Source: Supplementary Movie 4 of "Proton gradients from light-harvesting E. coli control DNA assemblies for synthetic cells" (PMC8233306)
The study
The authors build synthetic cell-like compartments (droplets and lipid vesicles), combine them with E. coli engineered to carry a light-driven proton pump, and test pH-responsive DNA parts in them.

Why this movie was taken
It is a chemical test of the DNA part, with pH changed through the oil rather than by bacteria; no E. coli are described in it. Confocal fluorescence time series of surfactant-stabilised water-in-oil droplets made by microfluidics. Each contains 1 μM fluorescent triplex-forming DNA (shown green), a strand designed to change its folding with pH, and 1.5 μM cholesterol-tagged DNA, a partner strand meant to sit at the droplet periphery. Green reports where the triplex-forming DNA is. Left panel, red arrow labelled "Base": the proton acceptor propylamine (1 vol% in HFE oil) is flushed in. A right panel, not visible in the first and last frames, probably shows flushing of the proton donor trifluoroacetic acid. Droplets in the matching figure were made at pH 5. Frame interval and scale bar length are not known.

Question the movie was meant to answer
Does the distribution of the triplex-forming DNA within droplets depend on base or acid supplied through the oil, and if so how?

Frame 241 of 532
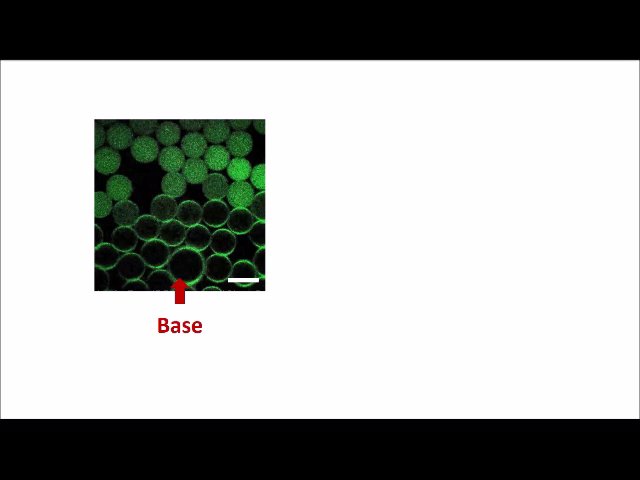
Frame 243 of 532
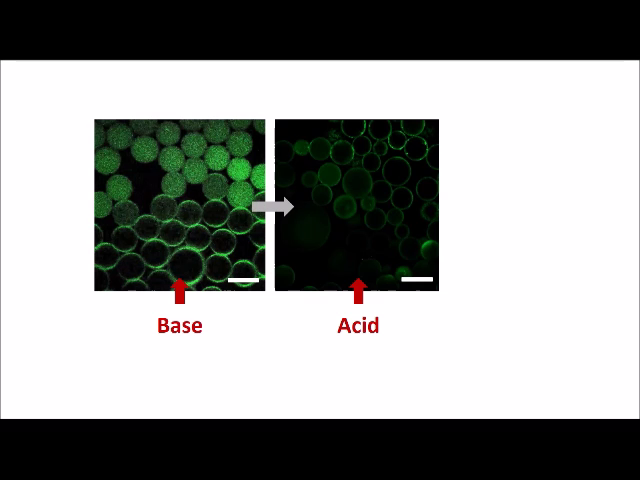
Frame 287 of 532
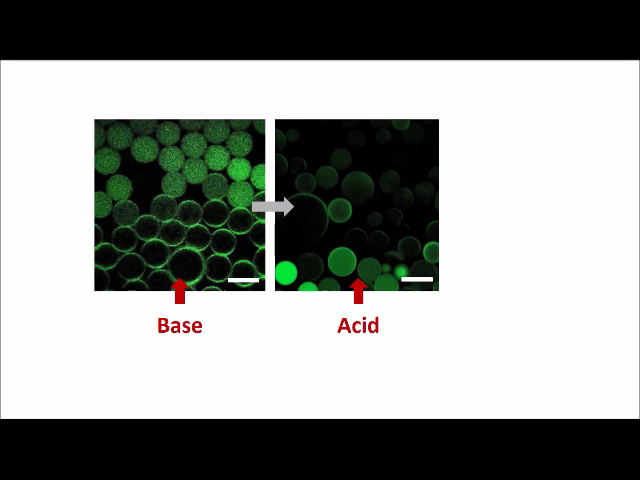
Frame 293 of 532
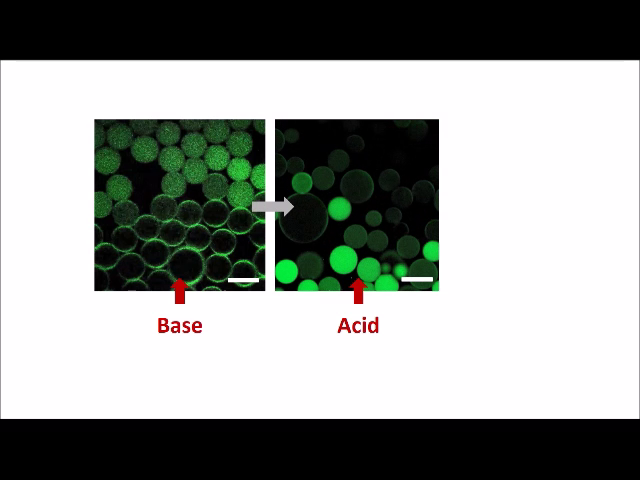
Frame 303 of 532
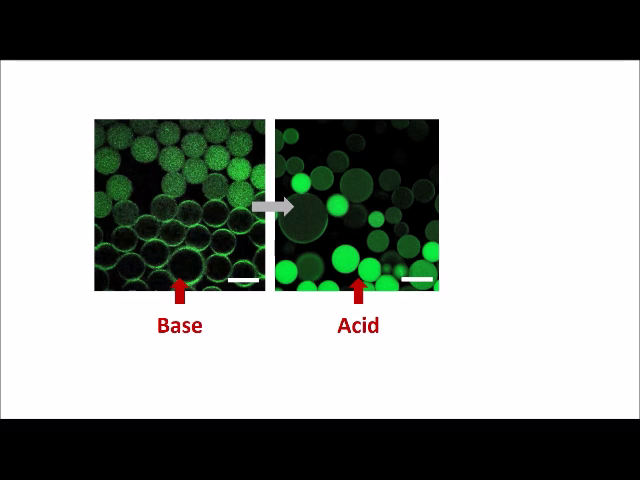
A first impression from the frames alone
A dimming phase runs ahead of a brightening phase under acid, so the return path is not the mirror of the base path. Under base, frames show lumens brightening, then emptying to rims. A simple reversal would go from rim to bright lumen to dimmer lumen. Instead, rims and lumens fade across the field by 277-282, including the farthest group, and strong filling then spreads from the inlet with no later dimming seen. Fluorescein-type dyes generally dim in acid, so bright droplets nearest the acid are unexpected if the dye is of that type; it is not named. Inference: emission may peak at intermediate pH, residual amine may be pushed ahead of the acid and raise pH first, or the acid may leave droplets near neutral after neutralising stored amine.

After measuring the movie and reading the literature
Acid dims, then brightens many DNA-filled droplets
When acid-loaded oil flows past droplets holding fluorescent DNA, 8 of the 13 droplets that could be followed faded before they filled with a brighter glow, and all 13 brightened; the paper mentions the final glow but not the fading before it.

In this movie a pH-switchable DNA strand should sit on droplet rims when basic and spread through the interior when acidic. The first reader saw the field fade under acid and then fill brightly, and argued that the return path is not the mirror of the base path. What is missing should come first: no pH trace, dye calibration or acid-free flush exists, so any cause is inferred from one clip of drifting droplets.

Both phases are in the pixels. Of 21 droplets chosen, 13 could be followed continuously to the end. All 13 brightened, by 1.7 to 24 times. Eight of 13 first lost at least a fifth of their intensity; five did not, three of them already dim when their tracks began. Without any tracking, discs 60-100 pixels from the inlet go from 26 to 7 and then 83, with troughs in all bands. Far and near quarters of the field change in opposite directions, so a single gain change is excluded. Brightening is later farther from the inlet (Spearman 0.80, n=12). The jump at frame 261 is only a display change.

Three corrections matter. By eye, some droplets go from rim to brighter lumen to dimmer lumen, and in the base panel 8 of 8 emptied lumens rose first, though those tracks are rough. The dimming is thus roughly what a reversal predicts; the extra step is the final brightening. Second, some fading is displacement: one bright droplet changes abruptly with a jump between frames 277 and 278 beside another that vanishes. Third, the largest droplet empties its lumen while keeping its rim, probably by changing height.

The best account is that the label's emission responds to acid in two stages. I give 0.6 to a real chemical sequence and 0.4 to that cause; motion and focus are the main rival at 0.3. Amine pushed ahead is unlikely because rims generally dissolve. Shrinkage is too small.

The paper already reports the final brightening and assigns it to pH-sensitive Cy5. Fig. 3e shows end states only, and the buffered images show no trough down to pH 4.3, which speaks against a simple pH effect on Cy5. The caption's 488 nm excitation conflicts with Cy5 in the figure and Methods, so the fluorescein argument cannot be settled. Fluorescein droplets that dim under acid delivered through oil are known; a sister paper used several dyes on this strand. Only the preceding dim phase is left as new. It is a minor caution that brightness during flushing does not measure free DNA.

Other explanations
1. Motion and focus make much of the dim phase, brightening alone being chemical (0.3). For: H, A and the large droplet lost at 277->278; many top-right droplets leave. Against: B, J, O, R and W fade while passing the continuity checks, at distances 41-153 px in the counted group, and all four bands show a trough. The edge-slope test of focus was too noisy to decide.
2. Residual propylamine pushed ahead raises pH first (0.1). For: A develops a rim at 280-291. Against: rims are generally lost during dimming.
3. Acid leaves droplets near neutral (0.1). For: hysteresis means lost rims need not return below pH about 7 (Supp. Fig. 12). Against: no rims generally re-form; TFA continues to arrive. Needs a pH dye.
4. Salt, surfactant or amine-quenching effects on the dye (0.1). Untested; search found no support.
5. Global gain or bleaching alone (under 0.05): excluded by simultaneous opposite trends.

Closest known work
Nearest: PMC8233306 (source, opened), which reports terminal brightening under TFA and hysteresis; left as new is only the dimming that precedes the brightening in 8 of 13 droplets. PMC4488745 (opened in passages): propylamine and acetic acid through oil; fluorescein dims in acid and recovers in base; same delivery, monotonic, no DNA. PMC8053122 (opened in passages): same triplex motif in droplets, released by caged acid in under 50 s, with Cy5, Cy3, Atto488 or Atto647; dye alters binding and hysteresis; passages read describe no dim-then-bright sequence. PMC8982050, PMC9428881, PMC3893224, PMC7698394 (not opened, abstracts only): nucleobases modulate dye brightness, a possible mechanism. PMC7545199 (not opened): cyanine lifetimes longer near droplet edges.

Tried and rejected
Global gain. Shrinkage. Frame 260->261 as signal. First tracking, whose pre-270 values for E, F, G and H cross a jump at 268-270 or 277-278: replaced by continuity-checked tracks. Row kymograph alone: confounded by droplets leaving. Edge slope as focus index: too noisy. Fig. 3e matched to the movie by eye only, not found. Movie 3 as a repeat: no acid.

